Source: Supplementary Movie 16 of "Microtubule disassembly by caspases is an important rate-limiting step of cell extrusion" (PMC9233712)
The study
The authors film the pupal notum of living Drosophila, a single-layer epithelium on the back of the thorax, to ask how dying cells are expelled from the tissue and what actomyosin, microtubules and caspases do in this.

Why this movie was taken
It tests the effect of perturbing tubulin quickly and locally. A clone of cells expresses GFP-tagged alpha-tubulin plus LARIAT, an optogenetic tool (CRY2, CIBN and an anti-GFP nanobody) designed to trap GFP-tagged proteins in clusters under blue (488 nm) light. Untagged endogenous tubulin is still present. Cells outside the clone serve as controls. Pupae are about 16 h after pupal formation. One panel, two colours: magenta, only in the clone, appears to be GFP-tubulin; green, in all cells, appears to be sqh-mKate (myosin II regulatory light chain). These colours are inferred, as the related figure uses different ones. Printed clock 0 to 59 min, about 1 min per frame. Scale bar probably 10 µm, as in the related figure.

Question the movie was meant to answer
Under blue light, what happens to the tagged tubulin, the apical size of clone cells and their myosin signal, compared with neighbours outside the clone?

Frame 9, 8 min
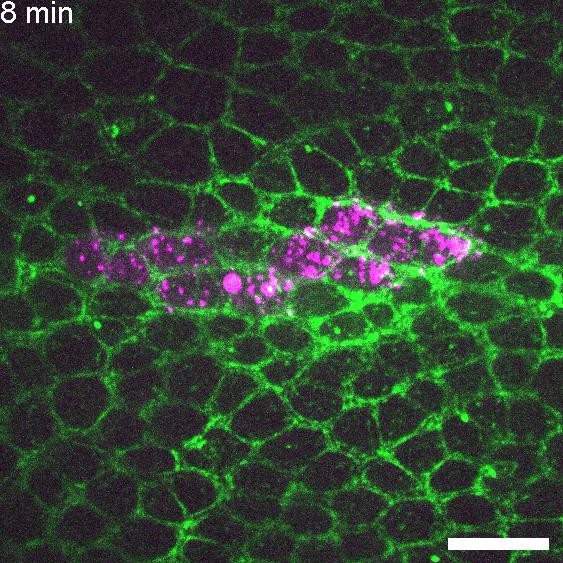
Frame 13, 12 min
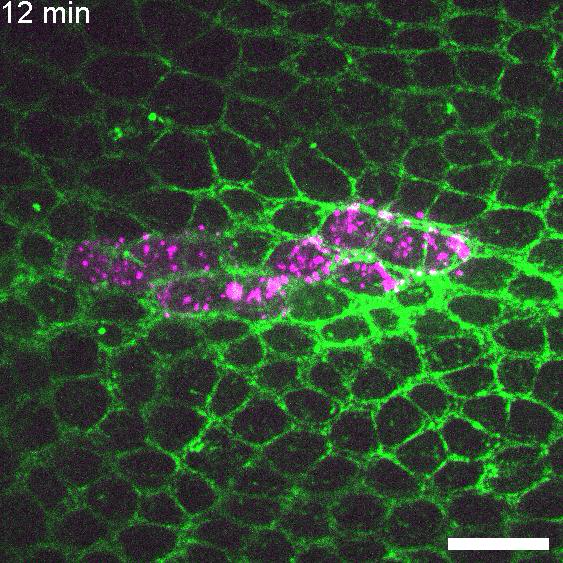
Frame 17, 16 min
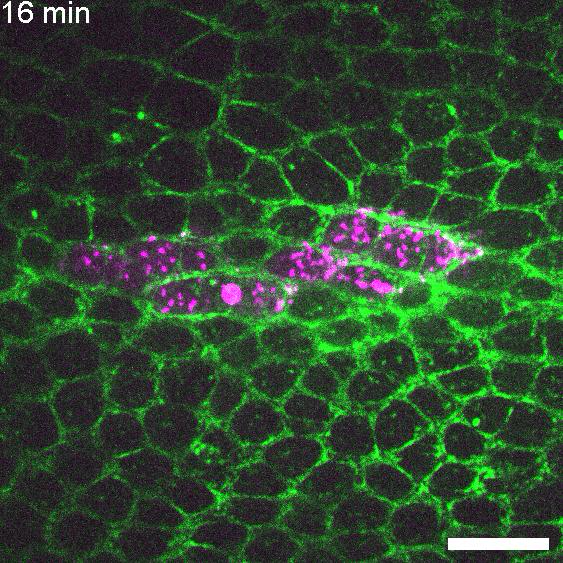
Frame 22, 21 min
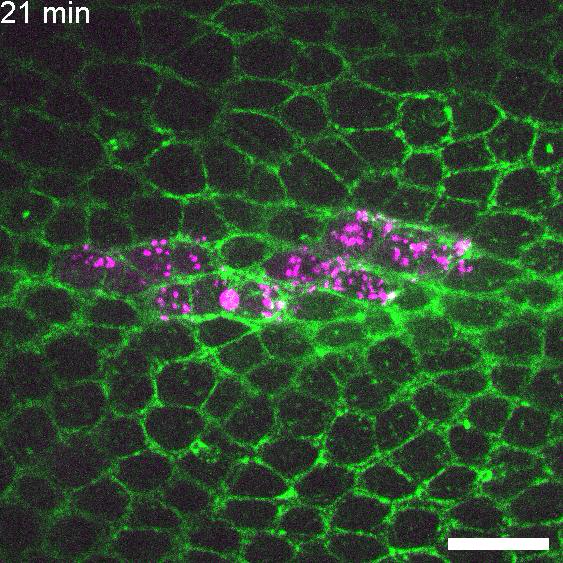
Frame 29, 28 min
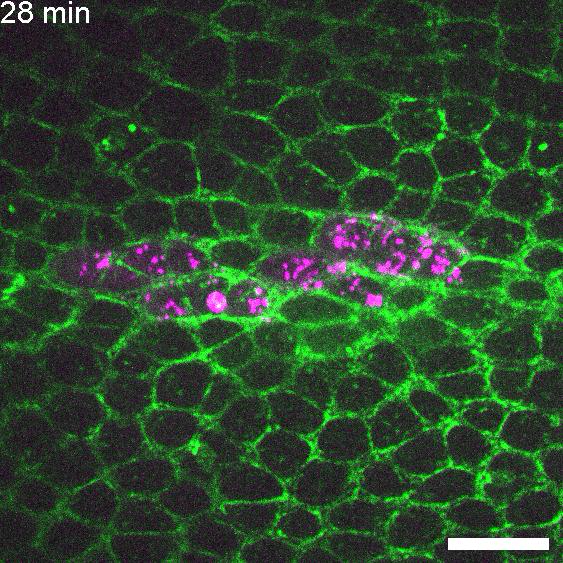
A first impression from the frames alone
A control cell beside the clone may be constricting towards expulsion. Seen in frames: a small unlabelled profile lies where thick myosin borders converge. It is a clear small cell at about 8-12 min, a tiny myosin-ringed profile at about 30-35 min, hard to resolve after about 43 min, and replaced by compact bright myosin near the end. Its identity is not certain in every frame. Established: cells are normally expelled from the pupal notum, and constricting cells gather myosin at their edges. Inference: an expulsion already under way in control tissue could explain the early myosin star and part of the neighbouring shrinkage, which would confound the comparison with the clone. Focus change or overlapping profiles are alternatives.

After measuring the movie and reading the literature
A normal cell shrinks away beside the clone
One unlabelled cell touching the light-treated clone loses nearly all of its visible top surface over an hour while three of its six neighbours grow, which most resembles the ordinary expulsion of cells already known in this tissue, although the final exit and cell death were not filmed.

In the pupal notum, dying cells narrow their apical surface and leave the sheet while neighbours close over them. The first reader suspected that one unlabelled cell beside the tubulin clone was doing so, and that this explained an early myosin star and part of the nearby shrinkage.

What cannot be tested comes first: there are no basal planes, no caspase reporter and no E-cadherin, and the film stops as the profile closes. Extrusion is therefore inferred.

The narrowing itself is real. The same profile can be followed from the first frame. Its lumen falls from about 6 to under 1 µm², whatever threshold or normalisation is used. Among 83 valid tracked labels it is the only one to fall so far; one lower label was a segmentation split. Three of six neighbours grow by 20-30%, one is flat, and two shrink. Loss of focus is thus unlikely, though only three planes are projected and sharpness declines.

Applied to two known extrusions, the same tracker finds the collapse in both. Ordinary extrusion is the best reading, about 70%. Against it, the cell takes nearly an hour rather than about 30 min, and contacts between its neighbours flicker throughout, so they are weak evidence. A small sensory-organ daughter is a serious rival: the laboratory itself notes that these are mistaken for extrusions.

The wider inference is not supported. The star peaks at frames 11-15, when the cell is still open, then falls, with a partial rebound in the last ten frames. That modest rebound could be a terminal ring, but it is much smaller than the published late increase, and my ring measure is a weak detector even in Movie 2. The early star is more probably a separate myosin-rich zone, such as the midline band visible in Supplementary Fig. 6 (midline position inferred). The extrusion also does not readily explain the two shrinking neighbours, one of them the clone cell, though a pull on them is not excluded.

If this cell was counted as a control, it would lower the control mean and work against the reported difference (inference); whether it was counted is unknown. Fig. 5i shows it unmarked, and the passages read do not mention it. Wild-type extrusion in the notum is well known from the source paper and the same laboratory. What is left is one incidental event: a caution in choosing control cells, of low interest. A causal effect of the clone is untested.

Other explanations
1. Small sensory-organ daughter narrowing apically, about 12%. For: right age; such lineage cells have small apices, precursors are myosin-active, and the same laboratory lists them as false extrusions; the border to the left cell is faint in frames 1-2 and 6-7, and the slow course fits. Against: no division filmed; area falls to almost nothing. Untested: no lineage marker.
2. Focus or projection loss, about 12%. For: only 3 planes projected, sharpness falls. Against: 3 neighbours grow, adjacent cells stay clear, extreme rank. Untested: other planes.
3. Small cell that would re-expand, about 5%. Untested, film ends.
4. Vertex gap or several cells, about 1%: continuous track from a roughly 6 µm² lumen.
5. Extrusion induced by the clone: a cause, not an alternative appearance; untestable with 1 event and no unlit or GFP-only movie.

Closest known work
Nearest: PMC9233712 (source, opened): same tissue, age and process; wild-type extrusion in about 30 min with late myosin. Left as new: only that one unmarked cell beside this LARIAT clone does it, more slowly.
PMC10323232 (opened): cites more than 1,000 notum extrusions in under 12 h and warns that sensory-organ divisions and cytokinesis mimic them. No tubulin clones.
PMC5769646 (opened): sensory precursors at 15-16 h are small-apex, concave and myosin-active; supports rival 1.
PMC12992536 (abstract opening only): midline compression promotes elimination.

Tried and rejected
A second 'disappearing' label was a split inside an intact cell. The first population script gave no output and was rerun. My earlier statement that the star simply fades as the cell closes was dropped: after field normalisation it rebounds in the last 10 frames. New neighbour contacts were dropped as main evidence because they flicker earlier. Saturation (0.1-15% of local pixels) limits myosin values. In Movie 2 the same ring measure rises only from 1.06-1.17 to 1.25, so it is a weak detector of a late ring.

